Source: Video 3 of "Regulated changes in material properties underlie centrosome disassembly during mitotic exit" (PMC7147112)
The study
The authors use FLUCS, in which a 1,455-nm infrared laser scanned repeatedly along a line drives local flows in the cytoplasm, to push on centrosomes in living one-cell C. elegans embryos and probe the mechanical properties of the pericentriolar material (PCM), the protein mass around the centrioles.

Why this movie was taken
It is one of a set applying the strongest flow (40 mW) at different mitotic stages; this embryo is in metaphase. No RNAi or drug is mentioned. Green is GFP::SPD-5, the PCM scaffold protein (the main text names the tag mMaple); magenta is mCherry::histone H2B, marking DNA. The grey background looks like transmitted light, but this is not stated. Single confocal plane, so objects can leave focus. The scan line crosses one centrosome; the other is untreated. Which one, the flow direction and when the laser is on are not stated. The printed clock runs 00:00 to 01:00 (min:s), about 2 s per frame. No scale bar.

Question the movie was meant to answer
Does strong flow through a metaphase centrosome change its shape, integrity or position?

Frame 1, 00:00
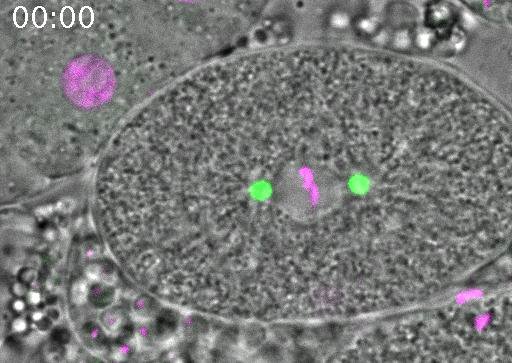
This one-cell embryo is in metaphase, with its chromosomes held between two mature centrosomes. H2B marks a single compact, slightly bent plate with no separated sister sets, so anaphase has not visibly begun. SPD-5 fills two compact, nearly round bodies of similar size at the spindle poles. The granule-poor zone around the plate is the spindle, whose dense microtubules exclude yolk and organelles; faint radial alignment of granules outside the poles probably reflects astral microtubules, which are unlabelled.

Each centrosome is a centriole pair inside a SPD-5 scaffold. From other work, PLK-1 phosphorylation promotes scaffold growth before mitosis, and the scaffold recruits proteins that nucleate and anchor microtubules. Cortical dynein pulls on the asters while spindle microtubules connect the poles to the chromosomes, so the PCM must bear load. It is later dismantled as mitosis ends.

FLUCS will drive cytoplasm through one centrosome, with the other as an internal reference. A weak, fluid PCM should stretch, shed material or break; a strong one should keep its shape and perhaps move as a unit, though spindle and astral attachments could resist that. Neither centrosome looks deformed or fragmented here, giving the baseline. The large H2B-labelled nucleus outside probably belongs to a neighbouring oocyte, suggesting that the embryo is still in the mother.

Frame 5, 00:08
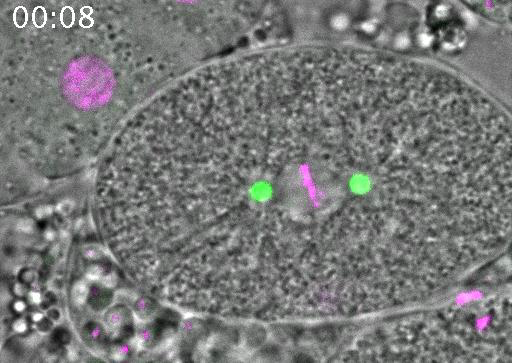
The spindle is holding metaphase without yet feeling any measurable flow, which makes these seconds the untreated baseline. Pole-to-pole distance changes by less than 1%, both SPD-5 scaffolds stay round, intact and in place, and cytoplasmic granules around either pole only jitter, with no directed stream. The absence of damage so far therefore says nothing about resistance to flow.

The H2B-labelled plate looks straighter than at the start, its step between two segments less marked. Chromosomes jostling on the plate as microtubules from the two poles balance their pull could do this, but so could a slight rotation relative to the focal plane, so I would not call it improving alignment. A faint H2B patch beside one end may be part of a chromosome slightly out of plane. There are no separated sister sets, so anaphase has not visibly begun.

Straight lanes radiating from one centrosome toward the cortex become clearer and persist for several seconds. They probably mark astral microtubules organizing granules and membranes, but do not by themselves reveal pulling force.

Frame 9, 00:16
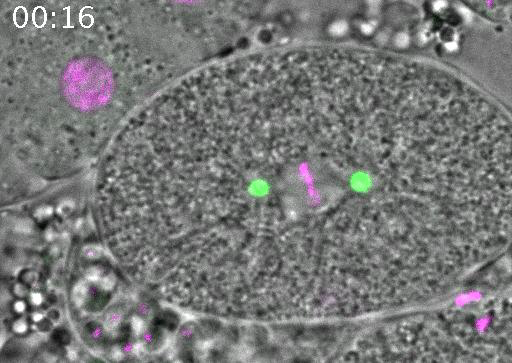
The flow now appears to have reached the spindle at one centrosome. From about 00:10 to 00:12 granules beside this pole, until then only jittering, stream away from the spindle axis by up to about a sixth of a centrosome diameter every 2 s, while those near the partner show no comparable stream. This pole and the plate shift sideways the opposite way by roughly a fifth of a diameter, the partner by less, so the coupled spindle is nudged as a whole. In the last 2 s the pole also starts to move outward, and pole-to-pole distance has grown by about 2.5% since 00:08.

In the same seconds its SPD-5 profile drops abruptly by about a quarter in area and a third in signal and becomes slightly flattened, while the partner does not change. The H2B plate dims too, by roughly a quarter, so local heating or a tilt out of the confocal plane is a more likely cause than loss of scaffold. No SPD-5 strands or fragments come off.

The plate becomes uneven, with diffuse H2B at one end, again perhaps from tilt or focus. Sister sets have not separated, so the spindle is being disturbed while still in metaphase.

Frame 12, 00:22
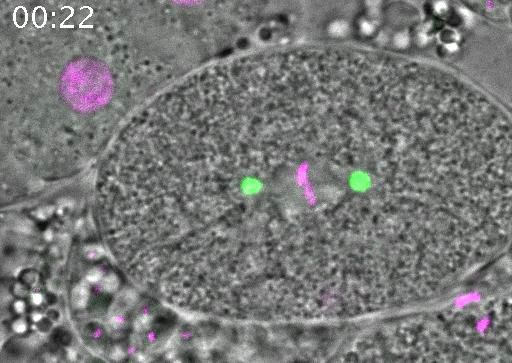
One centrosome is now displaced away from the chromosomes, and the cytoplasm around it moves with it. It goes outward in every frame, by about a third of its diameter in 6 s, while its partner barely shifts and stays round. Granules just beyond this pole move outward along the spindle axis by about a tenth of a centrosome diameter every 2 s, with a slower counterflow along one flank; the partner's side shows no comparable stream. A central stream with counterflow is the pattern an imposed flow makes, so this is probably the treated centrosome. The granules do not outrun the pole, however, so a pole pulled outward by cortical dynein could also drag some cytoplasm along.

Pole-to-pole distance grows by roughly 7%, mostly from this pole, and H2B still marks a single plate. The plate follows only part of the way, suggesting that the pole-to-chromosome link yields somewhat. Its SPD-5 profile is oval along the spindle axis and briefly tapers toward the chromosomes, as expected if spindle microtubules hold that side while the body is carried outward. No SPD-5 breaks away. A straight lane from this pole toward the cortex persists, so its aster appears to remain organized.

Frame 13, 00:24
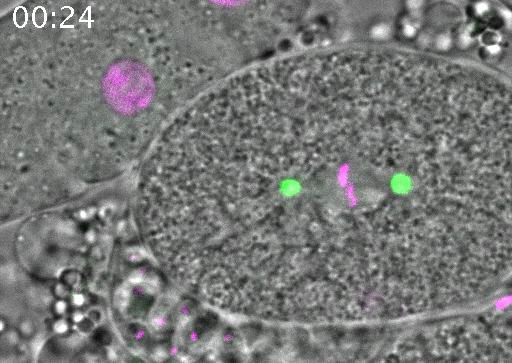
The whole specimen is carried sideways in this interval, so most of the motion is not a centrosome response. The neighbouring oocyte nucleus, surrounding tissue, chromosomes and both poles all shift together by nearly two centrosome diameters. The stage was probably repositioned, though the mother could also have moved. If the scan line stays fixed in the field, heating may now fall away from the centrosome.

Against that shared shift, the displaced centrosome still moves away from the chromosomes by about a seventh of its diameter, while its partner and the plate nearly keep their places. Pole separation gains about 2%, well above the scatter seen before any movement began, so the outward motion is real. Granules beyond this pole still move outward, but more slowly than in the previous seconds.

Its SPD-5 scaffold remains one body, oval along the spindle axis, with the taper toward the chromosomes less clear; that taper may therefore have been a brief distortion or a focus effect. H2B still marks one stepped plate, so the spindle remains in metaphase.

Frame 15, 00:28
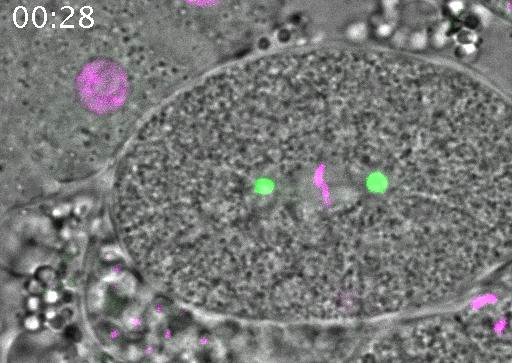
The displaced centrosome has almost stopped moving away from the chromosomes, and the stream around it has died down at the same time. The specimen is carried back toward its earlier place by just over one centrosome diameter, mostly in the last 2 s, and the oocyte nucleus, plate and both poles travel nearly together. Against that shared motion this pole moves outward by less than a tenth of its diameter, and pole separation gains only about 1%.

Just beyond the pole, granules now hardly move along the spindle axis, while those to one side of it still flow obliquely by about a sixth of a centrosome diameter every 2 s. The simplest reading is that the shifted specimen moved the pole out of the stream, which favours flow over steady cortical pulling as the main driver. A momentary balance between the push and spindle and astral attachments is still possible.

This centrosome's SPD-5 scaffold stays one bright, sharp-edged body, a little flatter, with no trailing strands; its partner remains round. The pole does not spring back, so the displacement is not simply elastic over these seconds. H2B still marks a single bent plate, so sister cohesion apparently persists.

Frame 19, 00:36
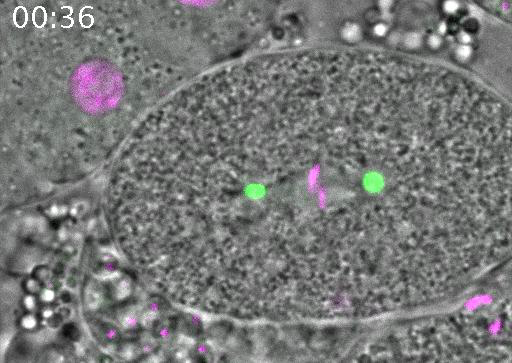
The displaced centrosome is creeping outward again, and a stream of granules has returned to it. It moves about a quarter of its diameter over 8 s, partly away from the chromosomes and partly sideways. Granules around it move the same two ways: outward just beyond the pole, and sideways in a band crossing the spindle axis at this pole. The partner's surroundings show neither. The pause at 00:28 and this restart thus both follow the local stream, as expected if the cytoplasm carries the pole, though dynein pulling could still add to it.

Pole separation rises by about 5%, with the partner shifting slightly the opposite way, and the spindle axis tilts by roughly 3°. The slow, continued movement suggests that the pole's microtubule attachments yield or remodel rather than holding it at a fixed length.

The SPD-5 scaffold stays one smooth oval, slightly flatter, with no strands shed; its partner stays round. The H2B plate is more clearly stepped into two offset segments end to end. These are not sister sets facing opposite poles, so anaphase still has not visibly begun. Dark streaks on both sides of the displaced pole may be granule-poor microtubule tracks or a focus change.

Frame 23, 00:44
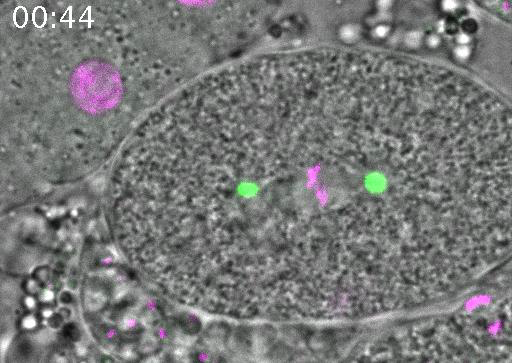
The displaced centrosome is moving outward faster, and its half of the spindle lengthens while the scaffold holds together. It moves by about a third of its diameter, mostly in the last 4 s, and pole separation rises by about 8%. Granules just beyond it speed up in those same seconds, to as much as a fourteenth of a centrosome diameter every 2 s, with counterflow on one flank. The H2B plate hardly follows, so the pole-to-chromosome link, rather than the PCM, appears to be yielding, probably through microtubule sliding or growth.

The partner also edges outward, by about a tenth of its diameter. A push on one pole through a stiff spindle would drag the partner inward, so cortical dynein or spindle elongation may be adding to the flow. Unperturbed spindles do lengthen mildly in late metaphase (PMC11376571), so flow need not explain every part of this.

The SPD-5 scaffold stays one flattened oval, without shed material. The H2B plate looks lumpier and slightly broader, perhaps from chromosomes shifting or tilting, but no sister sets have separated, so anaphase remains unconfirmed.

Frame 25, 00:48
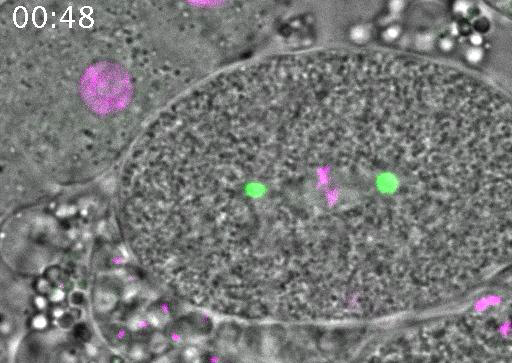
The spindle is still lengthening, but more slowly, and the displaced pole supplies most of the gain. Most of this interval's motion is the specimen being carried sideways, mainly in the last 2 s, by about half a centrosome diameter. With that shared shift removed, the displaced centrosome moves outward by a little over a tenth of its diameter, while its partner moves by no more than a twentieth and the plate stays put. Pole separation gains about 3%, a small but real step in a steady trend. The slower pole goes with a slower granule stream than in the fastest moments just before, so the two still change together.

This imbalance fits a force acting chiefly on one pole. Cortical dynein pulling evenly on both poles, or symmetrical elongation near anaphase onset, would be expected to move the partner as well, so neither looks sufficient alone. The displaced SPD-5 scaffold remains a single flattened oval with no shed material, while its partner stays round; whatever the force, the scaffold moves as one unit.

The H2B plate now shows two broader, more distinct clumps, one notched. Loosening sister chromatids could look like this, but so could a tilted plate; no sets have moved toward opposite poles, so anaphase remains unconfirmed.

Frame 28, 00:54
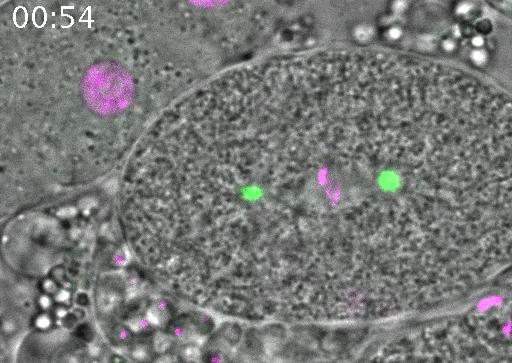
The displaced centrosome is being carried both outward and sideways, and the spindle turns with it. This pole moves by about a quarter of its diameter over 6 s, while its partner shifts slightly sideways in the opposite direction. The spindle axis rotates by roughly 2–3° about a nearly stationary plate, and pole separation rises by about 4%. Granules around the displaced pole move outward along the axis, strengthening to about a tenth of a centrosome diameter every 2 s, and drift sideways in the pole's own direction. A pole carried with the stream through a spindle stiff enough to pivot would give this pattern; uneven cortical dynein pulling could still contribute.

The displaced SPD-5 scaffold narrows slightly across the spindle axis and its ends look more pointed, but its length barely changes and nothing detaches. It may be deforming modestly under load, or partly leaving the focal plane; its partner stays round.

One end of the H2B plate becomes thinner and the other more diffuse, and the two clumps look less separate. This favours tilt or focus over the sister loosening I raised at 00:48; anaphase separation is still not visible.

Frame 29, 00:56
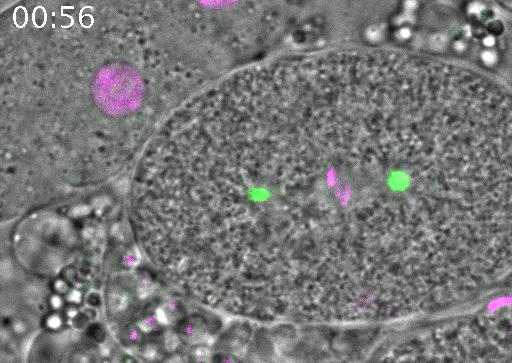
The displaced centrosome keeps moving away from the chromosomes as one intact body, and the rest of the spindle now begins to follow. Most of the motion over these 2 s is the whole specimen being carried sideways by about half a centrosome diameter. With that removed, this pole still moves outward by roughly a seventh of its diameter, and the H2B plate and partner shift the same way by less than a tenth, so pole separation gains just under 2%. That shared direction fits one pole being carried outward and tugging the spindle behind it, rather than both poles being pulled apart. Granules beyond the pole stream outward almost as fast as the pole itself, the strongest axial stream so far, so pole and cytoplasm are moving together.

The displaced SPD-5 scaffold stays a compact oval of nearly unchanged length and sheds nothing. Its ends look less pointed, so the outline at 00:54 was probably brief, but it is still clearly narrower across the spindle axis than the round partner. The plate shows a dense clump at one end and a fainter, broader one at the other, not sister sets facing opposite poles; anaphase separation is still not visible.

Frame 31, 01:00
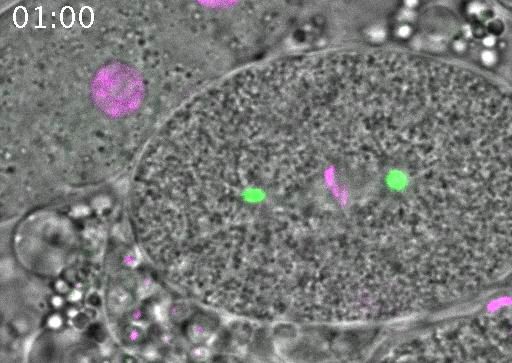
The displaced centrosome is still moving away from the chromosomes as one intact body, and the rest of the spindle now follows it more convincingly. This pole advances steadily by about a quarter of its diameter in 4 s. The H2B plate shifts the same way by roughly half as much and the partner by less again, so pole separation gains about 3%. This strengthens the 00:56 reading that one pole is carried outward and tugs the spindle behind it. Granules beyond this pole still stream outward with it, while the partner's side shows little motion. Since the granules keep pace without overtaking, flow carrying the pole remains the better reading, but stronger cortical dynein pulling on that side could add to it.

The SPD-5 scaffold remains a smooth oval along the spindle axis, slightly longer than at 00:56, with nothing shed. Straight lanes still radiate from this pole toward the cortex, suggesting that its aster stays anchored. One end of the H2B plate is a single dense segment, while the other resolves into two short strands lying partly side by side. A tilted plate, or sisters just loosening there, could look like this, but no sets have moved apart, so the movie ends without visible anaphase separation. The scaffold was displaced and modestly reshaped, but did not break.

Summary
Each mitotic centrosome is a centriole pair inside a SPD-5 scaffold that anchors spindle and astral microtubules. Chromosome attachments load it from one side and, from other work, cortical dynein from the other. Until about 00:10 the embryo holds a single H2B plate midway between two nearly round scaffolds, and the granules only jitter. Between 00:10 and 00:16 granules begin to stream around one pole, its SPD-5 profile shrinks abruptly, and it starts to move. By 00:22 it is moving outward with the granules beyond it, and it continues, with a pause near 00:28 while the specimen is shifted and the stream at the pole lapses, until 01:00. Pole separation rises by roughly 10% at 00:22, 20% at 00:36, 35% at 00:48 and 45% at 01:00. The displaced pole's distance from the plate grows by about two thirds, the partner's by about a quarter. The plate stays single, so the spindle lengthens without visible sister separation. The displaced scaffold becomes a narrower oval but never visibly breaks. Much of the apparent drift is the whole specimen moving.

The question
The movie answers most of it. Position changes clearly: one centrosome moves about one and a half diameters relative to the oocyte nucleus, and nearly two relative to the eggshell and adjacent tissue. Integrity is preserved: SPD-5 remains one body, with no lasting fragment in any frame over about 50 s of disturbance. By contrast, in the paper's companion movies the treated scaffold splits in two within about 20 s of the start at the metaphase–anaphase transition and in anaphase, so the metaphase scaffold looks mechanically stronger. That is one embryo per stage, and exposure may differ. Shape changes modestly: the profile is oval by 00:22 and narrowest near 00:56, its width down by roughly 30%, while the partner stays round. Attribution to flow is good but not complete. The granule stream appears as the disturbance begins, is local to this pole, has counterflow on a flank as in the paper's flow-only movie, and changes speed with the pole. But the granules do not outrun the pole, so dynein could contribute and drag some of them.

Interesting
1. The metaphase spindle lengthens by about 45% in 45 s while H2B stays in one plate. Unperturbed spindles lengthen only mildly before anaphase (PMC11376571), so this is unusual. Few kinetochore microtubules reach the centrosome directly in this embryo, chromosomes being anchored through the spindle network (PMC5437269); such a network could slide or grow under load while sister cohesion holds. I am confident of the lengthening, not the mechanism. Labelled tubulin and kinetochores, followed through anaphase with the laser off, would test it.

2. The half-spindle beside the round partner also lengthens. Measured against the eggshell and adjacent tissue, this is because the plate ends about half a centrosome diameter closer to the displaced pole's starting side while the partner ends almost where it began along the axis. Measured against the oocyte nucleus, which itself drifts, the partner seems to move outward instead. The eggshell is the better reference, so one pole tugging the spindle while the partner is held by its own astral attachments is the likelier reading. Confidence is moderate. Depleting GPR-1/2, which reduces cortical pulling, and stage-matched embryos without flow would test it.

3. The displaced scaffold changes in two steps. Its profile first drops by about a quarter in area and a third in signal between 00:10 and 00:16, as the H2B plate also dims, so heating or focus is more likely than SPD-5 loss. From then to 01:00 it lengthens by roughly 10–15% and narrows by a similar amount with little net change in area, as a scaffold stretched along the axis would. Confidence in the stretch is moderate to low, since tilt could mimic part of it. Z-stacks measuring volume and total SPD-5, plus recovery after the laser stops, would distinguish elastic from lasting change.

